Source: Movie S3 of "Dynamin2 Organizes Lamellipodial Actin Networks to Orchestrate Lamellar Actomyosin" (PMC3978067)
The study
The authors image living U2-OS human osteosarcoma cells on fibronectin-coated glass to ask what the large GTPase dynamin2 does in the actin networks near the cell edge. They deplete the cell's own dynamin2 with siRNA and express tagged normal or mutant rat dynamin2.

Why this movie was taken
It is one of a set comparing where different forms of dynamin2 are found. This cell was treated with dynamin2 siRNA and transiently expresses GFP-dyn2-ΔPRD, a dynamin2 lacking its C-terminal proline-rich domain (the part that binds partners such as cortactin), together with mCherry-α-actinin, used as a marker for actin filaments. Three stacked panels show the same region: top, merge (GFP-dyn2-ΔPRD green, mCh-α-actinin red); middle, GFP-dyn2-ΔPRD alone in grey; bottom, mCh-α-actinin alone in grey. Single focal plane, one frame every 3 s, 141 frames (about 7 min if every frame was kept); playback 60X real time. No clock or scale bar is printed.

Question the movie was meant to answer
How is dynamin2 without its proline-rich domain distributed near the cell edge, relative to α-actinin, and does this change over time?

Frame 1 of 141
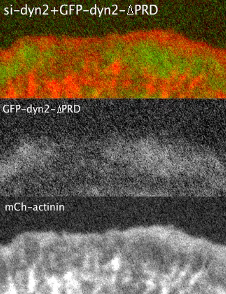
The flat margin of this U2-OS cell is built from two linked actin networks. In such cells, Arp2/3-branched filaments assemble against the membrane in the lamellipodium and flow rearward. Behind it, the lamella holds contractile bundles anchored to fibronectin through integrin adhesions, and α-actinin crosslinks filaments in both. Dynamin2 is best known for using GTP hydrolysis to cut vesicles from the membrane, but it also associates with actin, partly because its proline-rich domain binds SH3 proteins such as cortactin. Here the cell's own dynamin2 is depleted and the tagged form lacks that domain, so the movie asks where the remaining GTPase, lipid-binding and self-assembly regions can place the protein.

At the start, α-actinin lines the cell edge as a continuous rim, probably the lamellipodium, and concentrates further back in short streaks pointing toward the edge, probably adhesions and the bundle ends attached to them. Dyn2-ΔPRD is faint and diffuse. It is weak in the rim and strongest just behind it, in broad patches where α-actinin is relatively sparse, with little along the streaks. The truncated protein therefore is not simply following α-actinin. Whether it binds something in that zone or merely fills cytoplasm of greater thickness cannot be told from one frame.

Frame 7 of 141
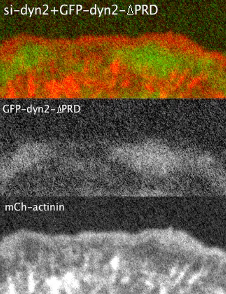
The margin is remodelling unevenly while the adhesions behind it hold. Over about 18 s the far-left edge pushes forward, the largest movement here, while the central and right-hand edge pulls back about half as far; the α-actinin rim stays continuous and the streaks behind barely move. This fits a lamellipodium in which the local balance between actin assembly and rearward flow shifts from place to place, while the lamella stays gripped to fibronectin. Rearward drift of the α-actinin network is only just detectable over so short a time.

Dyn2-ΔPRD keeps its place between these two α-actinin-rich regions, and the larger patch still overlies an α-actinin-poor area. Its brightness varies little beyond the noise between frames, so I would not call this recruitment. A small free protein pool should even out within seconds, so a lasting patch needs either a standing cause, such as locally thicker cytoplasm, or continual binding to membrane or actin. Low α-actinin there argues mildly against thickness alone, but there is no volume marker to settle it.

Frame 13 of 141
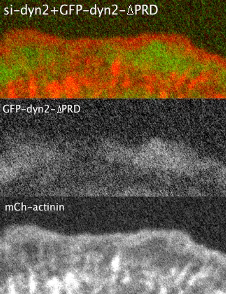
The cell is pushing out a local lobe of lamellipodium at the left of this margin, while the centre and right-hand crest stall or slip back slightly. The advance builds over the second half of these 18 s, and the α-actinin rim there widens as it goes. The streaks behind hold their positions, so the lobe probably grows by actin assembly outpacing rearward flow at the membrane, braced by an anchored lamella, rather than by the whole region sliding forward.

Dyn2-ΔPRD does not visibly fill the new lobe. The patch behind it becomes more diffuse and somewhat dimmer, though frame-to-frame noise and possible bleaching limit that reading, while the larger right-hand patch persists. So new α-actinin-containing network is evidently not enough to concentrate this truncated protein. Loss of SH3-partner binding could explain that, but so could a lobe too thin to give much signal; normal dynamin2 is the needed comparison.

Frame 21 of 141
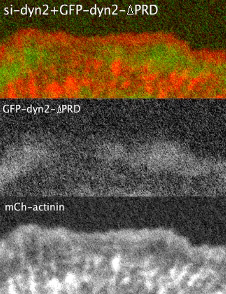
The protruding and retracting sectors of this margin are changing places, moving along the edge. Over about 24 s the far-left edge pulls back while the left lobe spreads toward the centre, and the right shoulder recedes as the flank beyond it pushes out. The brightest α-actinin streaks hardly shift, while the network between rim and streaks creeps rearward about three times as fast. That fits fast lamellipodial flow slowing at anchored adhesions, as shown in other spreading cells (PMC2535565), so the likely cause is still local changes in actin assembly relative to that flow.

The right-hand dyn2-ΔPRD patch becomes smaller and weaker in the later part of the interval, with a dimmer piece toward the centre. The α-actinin-poor zone beneath it does not clearly fill in, so α-actinin network is not simply displacing the protein. The left patch is distinct again, over another α-actinin-poor area, so its earlier dimming was probably not mainly bleaching.

Dyn2-ΔPRD thus continues to occupy zones poor in α-actinin network, but its amount there varies for some other reason. Exclusion by dense actin, changing thickness, or binding to another structure could each contribute.

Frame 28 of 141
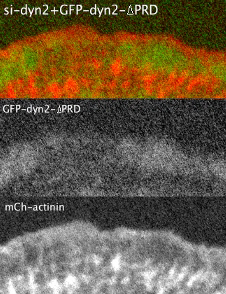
The margin is carrying its protrusion sideways as a travelling bulge. Over about 21 s the far-left edge keeps retracting while the lobe's crest passes toward the centre, ending at a notch beside the right-hand crest. The α-actinin streaks behind stay put, so the bulge is not cytoplasm sliding along. More probably, actin assembly switches on in neighbouring stretches of membrane as it fades behind. Bulges that travel along the leading edge are known in other cells and have been modelled as excitable actin branching (PMC3914813), but no nucleator is marked here.

Dyn2-ΔPRD does not travel with the bulge. It stays weak in the advancing α-actinin-containing lobe, while the left patch brightens over its α-actinin-poor area despite the retreating edge. The right-hand patch recovers only partly, over an α-actinin-poor zone that now looks wider, so it does not simply grow in proportion to that gap. The reciprocal pattern therefore holds in space, without separating exclusion from thickness or binding.

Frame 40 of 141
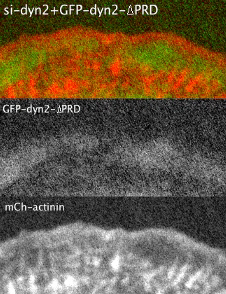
The travelling bulge stalls and the margin evens out. Over about 36 s its crest stops moving sideways. The far-left edge first retreats, then advances again, while the notch beside the bulge gives way to a shallower dip nearer the right-hand crest. Protrusion is therefore not simply passing along the membrane in one direction. Local assembly probably rises and falls, with membrane tension helping to smooth the outline. α-Actinin brightens just behind the former notch, suggesting that network there is compacting or becoming more crosslinked; the adhesion-like streaks stay put.

Dyn2-ΔPRD persists in the right-hand α-actinin-poor zone, now more sharply bounded by a smooth rim, but it dims a little there as α-actinin in the same zone also falls. A parallel fall points to the cytoplasm thinning, or another shared cause, rather than one protein displacing the other. Late in the interval, a weak band also appears behind the stalled crest, where α-actinin is slightly reduced, but not at the bright α-actinin focus. So its absence from the lobe was not permanent: it may enter as the network thins or the lobe thickens. The signal is near the noise, so this is tentative.

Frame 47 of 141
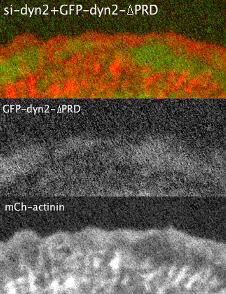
The margin is breaking its single broad bulge into several smaller protrusions. Over about 21 s the old crest retreats steeply, a notch cuts in on its far-left side, and a small lobe pushes out beyond it. The central dip becomes shallower because the crest beside it sinks, not because the dip advances, while the right flank moves forward and the right-hand crest sharpens to a small point. Adjacent membrane a short distance apart is thus doing opposite things over still-stationary α-actinin streaks, which favours local control of actin assembly, adhesion or retraction over a cell-wide contraction. The α-actinin focus behind the former notch disperses midway, so any compaction there was short-lived.

Dyn2-ΔPRD keeps its two broad patches. The left one reaches the base of the new lobe, where α-actinin is sparse. The weak band behind the old crest persists as that edge pulls back, supporting the tentative entry seen earlier. Brighter spots within it last only single frames, so they are not evidence of assembly or vesicle scission.

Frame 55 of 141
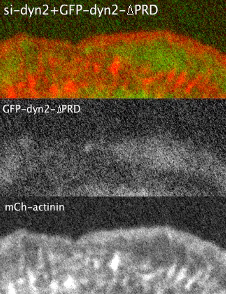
The margin gathers its small protrusions into two lobes, separated by a retracting saddle. Over about 24 s the small middle lobe sinks, its far-left notch opens out, and a new notch cuts in on its other side. That notch is deepest near the end, then starts to shallow. Beyond it, the old crest merges with the right-hand crest into one broad, smooth-rimmed lobe, while the far-right flank recedes. Actin assembly probably fades beneath the middle lobe, letting rearward flow or membrane tension draw it back; the α-actinin streaks stay anchored. The small point on the right-hand crest persists and shifts slightly toward the centre, and late on a short oblique α-actinin streak runs back from it, so it is probably the tip of a small crosslinked filament bundle.

Dyn2-ΔPRD again matches the α-actinin-poor territory: the right-hand patch stretches toward the centre as that zone lengthens beneath the new rim. The left patch becomes fainter and more diffuse. The weak band behind the old crest shrinks to a small spot beside the notch, seen repeatedly over the last 12 s or so. It is longer-lived than the earlier flickers, so possibly a real local accumulation or a membrane fold, but too faint to identify.

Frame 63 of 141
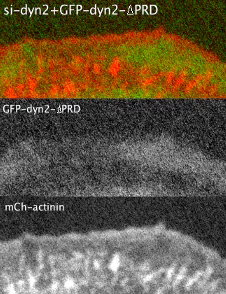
The margin flattens as its two lobes level out: over about 24 s the notch between them fills within roughly the first half, while the left lobe sinks back and the right flank recedes. Renewed actin assembly at the notch probably pushes that membrane out, with tension helping to straighten it. At the right-hand crest, the small α-actinin-containing point sharpens and persists. It advances only slightly while its neighbours slip back, and keeps shifting toward the centre. A remnant pinned to the substrate should stay in place, so a short microspike carried along the edge fits better.

Dyn2-ΔPRD loses the spot beside the notch almost at once, so that spot was no lasting structure; a transient fold or noise remains likely. The right-hand patch reaches up beneath the crest, where a wedge of low α-actinin nears the rim, and continues along the receding flank behind a narrower α-actinin band. The truncated protein still tracks α-actinin-poor territory, now closer to the edge, although a retracting flank may also thicken and raise its signal.

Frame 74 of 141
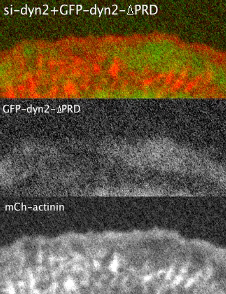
The lamella is building new α-actinin structures closer to the edge while the right flank turns from retreat to protrusion. Over these 33 s small α-actinin clusters brighten in the left-centre, well in front of the older streaks, moving the front of the crosslinked zone forward. They probably mark young adhesions or bundle ends, although no adhesion marker is present; in other spreading cells new adhesions form in the lamellipodium and the slow-flowing lamella then advances to them (PMC2535565). The older streaks hold, so the flank's advance is again probably renewed actin assembly. Its α-actinin rim broadens and loses its sharp, bright band, as expected if fresh network spreads the crosslinker out.

The crest slips back, carrying its small point with it. The point becomes less prominent late on but keeps shifting slowly toward the centre without lengthening. It is therefore no growing filopodium; a short microspike sliding along the edge fits better than a pinned remnant.

Dyn2-ΔPRD stays beneath the crest and in a band along the flank, but is weak in the newly added strip, so its distance from the flank edge increases. The band's survival after the flank reverses argues mildly against thickening by retraction as its only source.

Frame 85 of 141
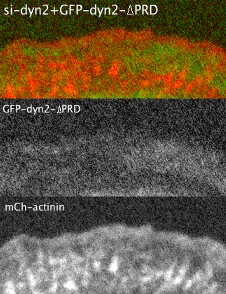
Protrusion shifts along the margin toward the centre: over about 33 s the right flank first bulges and its notch beside the crest fills. Then, in the second half, a central lobe rises while the crest beyond it slips back. The small α-actinin-containing point, nearly flush with the edge early on, stands out again where the two meet, a little nearer the centre than before. It is probably the same short bundle still sliding along the edge, exposed again as the membrane beside it sinks. The far-left edge also advances, leaving a shallow saddle behind. The main adhesion-like streaks and the newer left-centre clusters persist, again favouring local assembly over a sliding lamella.

The right-hand dyn2-ΔPRD patch dims throughout, most strongly on its central side beneath the rising lobe. The fall is too fast and too one-sided for bleaching alone, and α-actinin directly beneath the lobe hardly changes, so replacement by α-actinin network is not the obvious cause; cytoplasm drawn thin by protrusion would fit. The far-left patch fades, while a faint strip appears late behind the saddle. This redistribution suggests that the truncated protein is readily displaced, though exclusion by network and changing thickness remain unresolved.

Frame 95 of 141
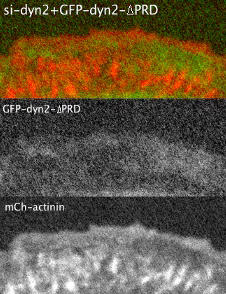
The margin draws in at both ends while its middle fills out. Over about 30 s, the saddle beside the left lobe advances into a plateau and the far-left edge pulls back, leaving a steep corner. On the right flank, a notch and a small point form early. The notch then fills as the membrane beyond recedes, leaving a second corner under a bright, smooth α-actinin rim. Actin assembly is probably sustained beneath the plateau and failing at the ends; the main α-actinin streaks still hold. The travelling point on the central crest now moves faster toward the centre, sharpening midway before it blunts, as expected of a short bundle sliding along the edge.

Dyn2-ΔPRD persists in the right-hand α-actinin-poor zone, shifting toward the corner, and the left patch is clearer again. A faint strip also appears repeatedly close behind the central lobe's rim, where α-actinin is not obviously depleted. If real, it argues against strict exclusion by α-actinin-containing network: the protein may enter as the new lobe thickens or matures.

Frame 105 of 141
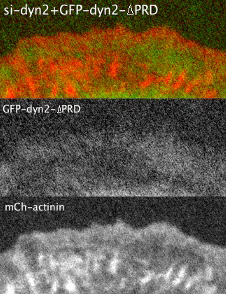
A second lobe is growing on the right shoulder, splitting the margin again. Over these 30 s the shoulder beside the central point first swells gently, then rises clearly in the second half, leaving a saddle between them, while the right corner retracts into a smooth slope. The α-actinin rim spreads into a broader, less sharply bright band within the lobe, again fitting fresh actin assembly over streaks that hold. The central point drifts steadily toward the left lobe without lengthening much. In other lamellipodia, obliquely oriented filament bundles slide sideways this way, though a moving boundary between protruding sectors would look similar.

Dyn2-ΔPRD concentrates less toward the vanishing corner and more beneath the new lobe, over α-actinin-poor territory, but stays weak in its leading strip. The patch lies there before most of the advance, so it is not simply following the edge outward. The strip behind the central lobe brightens briefly, then fades, weakening my earlier argument against exclusion.

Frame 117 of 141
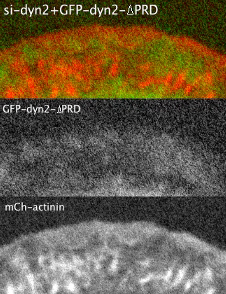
The margin settles into one broad arch as its lobes even out. Over about 36 s, the right shoulder's lobe sinks back while the saddle beside it fills and the far-left edge advances, softening its corner. Actin assembly has probably shifted to the lagging stretches, with membrane tension rounding the outline; the main α-actinin streaks still hold. The central point keeps drifting toward the left lobe, faster in the second half, then blunts into the arch. Just before it blunts, α-actinin brightens at the point and briefly forms a short oblique streak running back from it. Together with its survival while the saddle fills, this favours a sliding filament bundle over a mere sector boundary; in other cells, bundles drift sideways more slowly when rearward flow is reduced (PMC7296148).

Dyn2-ΔPRD remains in the right-hand α-actinin-poor zone, now more drawn out along the flank and closer to the edge where the lobe sank. The left patch persists. Late on, dyn2-ΔPRD signal from further inside the cell extends forward between two groups of streaks, again where α-actinin is sparse. Faint patches also return behind the central rim, partly near small α-actinin gaps, but are too noisy to establish exclusion or binding.

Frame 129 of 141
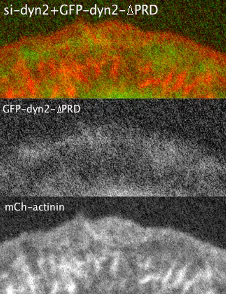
The central stretch of the margin pushes out a large lobe over about the first 18 s, then its far side begins to sink while the edge near the small point stays forward. The point, which had blunted rather than disappeared, sharpens again; it moves toward the left lobe over that same first phase, then nearly stops. An oblique α-actinin streak is visible deep in the lobe from about 12 s, and late on a clear one runs back from the point itself. That makes a bundled, crosslinked root more likely than a mere sector boundary; lateral flow or growth at its tip could have carried it sideways. A cleft between point and lobe suggests that actin assembly differs on either side.

Dyn2-ΔPRD builds up in a distinct patch behind the lobe, near the inner part of the streaks. The patch is brightest as the lobe passes its peak, then spreads into a weaker strip and slips toward the left lobe, still clearly above its surroundings when the interval ends. α-Actinin is not depleted there, so the protein can concentrate close to α-actinin-containing network, against strict exclusion, though binding, a membrane fold or local thickening would all fit. The left patch lasts, and the right-hand patch separates into two pieces, still mainly over α-actinin-poor territory.

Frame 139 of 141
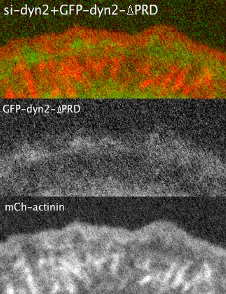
The margin swaps protrusion between neighbouring sectors once more: over these 30 s the central lobe sinks while the right shoulder rises from a small bump into a broad lobe, leaving a narrow notch between them. The main streaks hold, so local actin assembly probably fades at the centre and strengthens at the shoulder. The oblique α-actinin streak is clearest within the first 9 s or so, then shortens and blurs as its point blunts, as expected if a transient bundle disassembles or splays into the surrounding network.

Dyn2-ΔPRD gathers into a strip behind the sinking central edge, most distinct midway, shifts slightly rearward with that edge, then weakens. Its brightest part comes to overlie an α-actinin gap beside the streak, which softens my last argument against exclusion. Lasting over several frames, the strip is more than flicker, but retraction could thicken this zone, so specific binding remains unproven. The right-hand patch again lies beneath the new lobe and is weak at its rim.

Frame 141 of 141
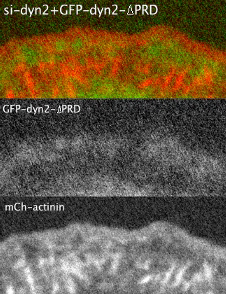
The margin barely changes in these last 6 s: the notch beside the right shoulder's lobe shallows slightly, the left crest blunts, and the α-actinin streaks hold. Actin assembly and rearward flow are probably near balance along most of this edge for the moment.

Dyn2-ΔPRD loses its continuous strip behind the central edge. What remains is a compact spot over the small α-actinin gap, flaring for one frame and then weakening beside a second faint patch. One such flare is not evidence of assembly or scission. The right-hand patch remains over the α-actinin gap beneath the new lobe, and the left patch over its own.

Across the movie, the truncated dynamin2 mostly occupies α-actinin-poor zones behind the rim and is rarely seen at the advancing edge. The amount in a zone does not follow α-actinin simply, however: the right-hand patch lost about a third of its signal, far more than the cell as a whole, although its zone stayed poor in α-actinin. The pattern is consistent with the proline-rich domain being needed to join the actin network at the edge. Exclusion, cytoplasmic thickness and membrane binding remain unseparated without a volume marker.

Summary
The flat U2-OS margin fluctuates without much net advance. Actin assembly probably competes with rearward flow and membrane tension sector by sector, in front of a lamella gripped to fibronectin. A left lobe grew from about 18 s and travelled sideways as a bulge (about 60–81 s). It stalled by about 90 s, split, and levelled by 186 s. Further lobes then rose and sank at the right flank, centre and right shoulder (about 190–414 s). α-Actinin stayed in the rim throughout, and its network crept rearward, two to three times faster between rim and streaks than at the streaks. The streaks, probably adhesions and bundle ends, held over each interval but slid slowly inward. From about 180 to 225 s new α-actinin clusters formed in front of them in the left-centre, and the bright central focus faded from about 220 s.

Dyn2-ΔPRD stayed faint and diffuse, mostly between rim and streaks where α-actinin was sparse. Its patches shifted, split and re-formed, and it was usually weak in newly advancing lobes. Late in the movie a patch and strip lasted about a minute behind the central edge.

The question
Dyn2-ΔPRD is distributed diffusely behind the edge, largely reciprocal to α-actinin in space: weak in the rim and streaks, strongest in the α-actinin-poor zone between them (frames 1, 28, 63). Through time the match is looser. Over the first two minutes both signals fell together, by about a quarter, in the right-hand zone, which suggests thinning there; later dyn2-ΔPRD faded further while α-actinin changed little. Just behind the edge, dyn2-ΔPRD tended to fall about 10 s after protrusion and rise after retraction. I saw no lasting enrichment at the rim.

In the study's matching movie of full-length dynamin2 (Movie S2), the protein does line the rim, where it is about 1.4 times as bright as just behind and strengthens with protrusion; for dyn2-ΔPRD the same ratio is about 0.2. With one cell each, this supports a need for the proline-rich domain at the edge. It does not say which partner is lost, nor whether the residual patches reflect thickness, exclusion by dense network or membrane binding.

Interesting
1. The bulge travelled along the edge while the streaks held (frames 21–28). This could be a lateral wave of actin assembly. I am confident of the movement, but moderately of the cause. Imaging an Arp2/3 or WAVE marker, with and without CK-666, would test it; rescue with full-length dynamin2 would show whether ΔPRD matters.

2. One small point travelled from the right-hand crest toward the left lobe across about 40% of the visible margin (about 135–370 s), then stopped. It was hard to see near 225 s, so continuity there is probable. Oblique α-actinin roots appeared near frames 53, 116 and 129. It is probably a microspike-like filament bundle carried sideways as the network flows back, as described in other cells (PMC7296148). Confidence is fairly high; speckle imaging of actin with a fascin or VASP marker could distinguish sliding from a moving sector boundary.

3. Dyn2-ΔPRD built up behind the central lobe as it peaked and sank (frames 119–140), first without α-actinin depletion and later over a small gap. A weaker band accompanied the earlier sinking crest (frames 36–55). Retracting membrane may thicken or fold there, or the protein may bind it. Confidence in the cause is low; a soluble volume marker and a membrane marker, with FRAP of dyn2-ΔPRD, would separate filling from binding.

